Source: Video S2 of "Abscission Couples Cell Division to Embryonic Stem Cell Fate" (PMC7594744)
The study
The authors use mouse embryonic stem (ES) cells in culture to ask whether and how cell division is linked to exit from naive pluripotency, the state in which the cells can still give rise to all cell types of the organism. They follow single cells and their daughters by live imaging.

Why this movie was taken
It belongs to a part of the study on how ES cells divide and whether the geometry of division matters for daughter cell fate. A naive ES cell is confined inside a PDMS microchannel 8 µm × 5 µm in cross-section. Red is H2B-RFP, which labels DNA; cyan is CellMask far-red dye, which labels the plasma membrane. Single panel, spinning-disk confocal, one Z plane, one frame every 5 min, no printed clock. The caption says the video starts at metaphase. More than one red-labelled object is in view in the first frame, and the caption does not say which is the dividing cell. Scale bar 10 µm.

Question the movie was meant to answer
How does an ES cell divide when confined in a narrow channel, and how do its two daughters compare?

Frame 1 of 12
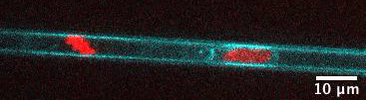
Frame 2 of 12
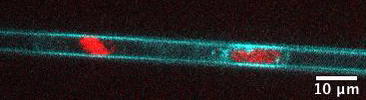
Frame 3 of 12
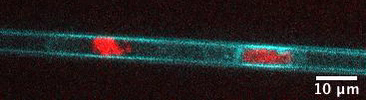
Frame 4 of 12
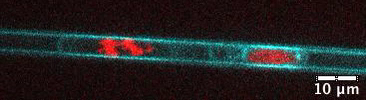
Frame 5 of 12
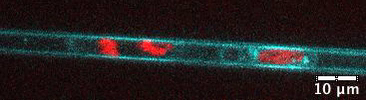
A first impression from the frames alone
Dividing cell slides fast in metaphase and brakes as it divides, while the neighbour keeps a roughly steady pace. Seen, by rough measurement: the chromosome midpoint advances about 3-4 µm per frame up to anaphase onset, but only about 1 µm per frame by frames 10-12. The far-end membrane slows in the same way where it is visible (about 3 µm per frame around frames 3-5, about 1 µm per frame in frames 10-12). The rear edge of the neighbour's nucleus keeps moving about 2 µm per frame on average, with scatter. The midpoint-to-neighbour distance therefore falls from about 41 to 37 µm before anaphase, then grows back to about 41-42 µm. One shared stage drift cannot give two speed profiles, so at least the difference is real cell movement. Established: mitotic cells usually weaken their adhesions, and confined cells can be moved by pressure or fluid flow. Inference: the poorly anchored mitotic cell is carried by flow or pressure and grips the walls again at division, or the neighbour migrates actively while the dividing cell drifts. This goes further than the summary, which treats the motion as common to both cells.

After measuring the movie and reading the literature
Confined dividing cell slows after its chromosomes separate
In one movie of one pair of cells in a narrow channel, a dividing mouse stem cell travels the same way as its neighbour and slows about threefold some 12 minutes after its chromosomes begin to separate, while the neighbour's nucleus keeps its pace; why it slows was not tested.

The claim rests on one division in one movie (1 of 1), and its cause could not be tested: there is no flow tracer, no adhesion or myosin readout and no non-dividing pair in the same kind of channel.

Two cells lie end to end and both move right. The left one is in metaphase; the right one has an interphase nucleus. The dividing cell's rear membrane advances 3.03±0.16 µm per 5-min frame in frames 1-6 and 1.05±0.11 in frames 7-12, unchanged when its faintest frames are dropped. Its chromosome midpoint goes from 3.06±0.11 to 1.17±0.07. The rear edge of the neighbour's nucleus holds 2.30±0.14, then 2.14±0.12. The break lies near frame 6.5, roughly 12 min after anaphase onset and before the partition is visible at frame 9.

Two corrections matter. Part of the early chromosome speed is the plate shifting within its cell. And the neighbour does not keep pace as a whole: the band between the cells brakes from 2.53 to 0.95 µm per frame, so the gap behind its nucleus opens, and its front slows mildly, from 2.45 to 1.78. The band is ambiguous in frames 4-7.

Shared stage drift cannot make the difference, because the dividing cell first gains on the neighbour's nucleus (+0.73 µm per frame) and then falls behind (-1.09). Drift is also an unlikely source of the common motion: the walls of the tilted channel shift 0.4 px where drift along image x would give 5.6 px. Drift exactly along the channel is not excluded, as no fixed mark was found.

At about 40%, I favour a coupled pair: a weakly anchored mitotic cell carried with a moving neighbour, whose wall drag rises at mitotic exit. Poor matrix adhesion with stronger cell-cell adhesion in mitosis is known in other cells. Against it, the dividing cell outpaces the neighbour before the break, and step correlation is significant only for the contact band (r=0.73, p=0.015), not for rear or midpoint. Coincidence and flow remain open.

Neither other movie opened has a channel. The printed 10x10 µm division shows no obvious slide, but that cell does not fill its channel. Fig. 3G has hourly steps. The paper prints this sequence in Fig. S3A, and nothing I read discusses its movement. Motility changes around division are known; what is left is one trace, with its cause unsettled.

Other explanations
1. Coincidence: the neighbour moves or extends on its own, or the follower's motility changes for unrelated reasons (about 28%). For: n=1, no non-dividing control pair. Against: three separate traces of the dividing cell break within frames 5.25-7.5, though they are one cell and not independent.

2. Channel flow or pressure carries both plugs and the dividing cell's friction rises (about 22%). For: cells span the channel; medium and cells were loaded by syringe; the rear cell is the faster one early, as a push from behind could give. Against: the neighbour's nucleus keeps its pace. No tracer: one speck, seen once (frame 5).

3. Stage drift or re-framing as a major part of the common motion (about 7%). It cannot make the difference, since relative velocity reverses sign. Against: drift of 95 px along image x would move the tilted walls 5.6 px; they move 0.4 px in total. Not excluded exactly along the channel: wall texture gave no stationary fiducial (zero-lag correlation about 0, while the burned-in scale bar gave 0.86). If such drift existed, "braking" would instead be a reversal relative to the neighbour.

4. Chromosome or spindle movement alone (<3%). Against: the rear membrane breaks the same way, also without the faint frames.

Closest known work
Nearest opened: PMC10104879. Same: mitotic HeLa, MDCK and MCF7 cells strengthen matrix adhesion poorly, and mitotic cells strengthen cell-cell adhesion, which is the proposed mechanism. Differs: force spectroscopy, no channel, no motion, no recovery at telophase in the passages read. Left as new: the speed trace of one ES cell sliding in metaphase and slowing around telophase beside a moving neighbour.

PMC10553821 (opened): dermal mesenchymal daughters separate at cytokinesis, often pause, then move fast for about 3 h. Same: motility locked to division, with a pause. Differs: tissue, no metaphase slide.

PMC9214262 (opened): division inside migrating neural crest chains; leader daughters differ in speed. Same: division in a moving file. Differs: in vivo, no telophase slowing in the passages read.

PMC3382600 (opened): confinement gives asymmetric and multi-daughter divisions. Word search for migration, displacement, velocity and motion found nothing.

PMC12019219 (abstract only): friction directs confined cells without focal adhesions; no mitosis in the abstract.

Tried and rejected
Shared drift as cause of the difference: rejected, relative velocity reverses sign. Drift along image x: rejected from wall position. Wall texture as fiducial: failed. Duplicated frames: none, consecutive differences 10.3-11.9 grey levels. Chromosome movement alone: rejected by rear membrane, also without faint frames. Image-edge clipping of the neighbour nucleus in frame 12: real, but excluding it changes little. Alternative interface line: cannot be followed through the break. Lumen dye as flow tracer: not informative. Steady pace for the whole neighbour: rejected for its rear end and weakened for its front. Last search refused, quota used.

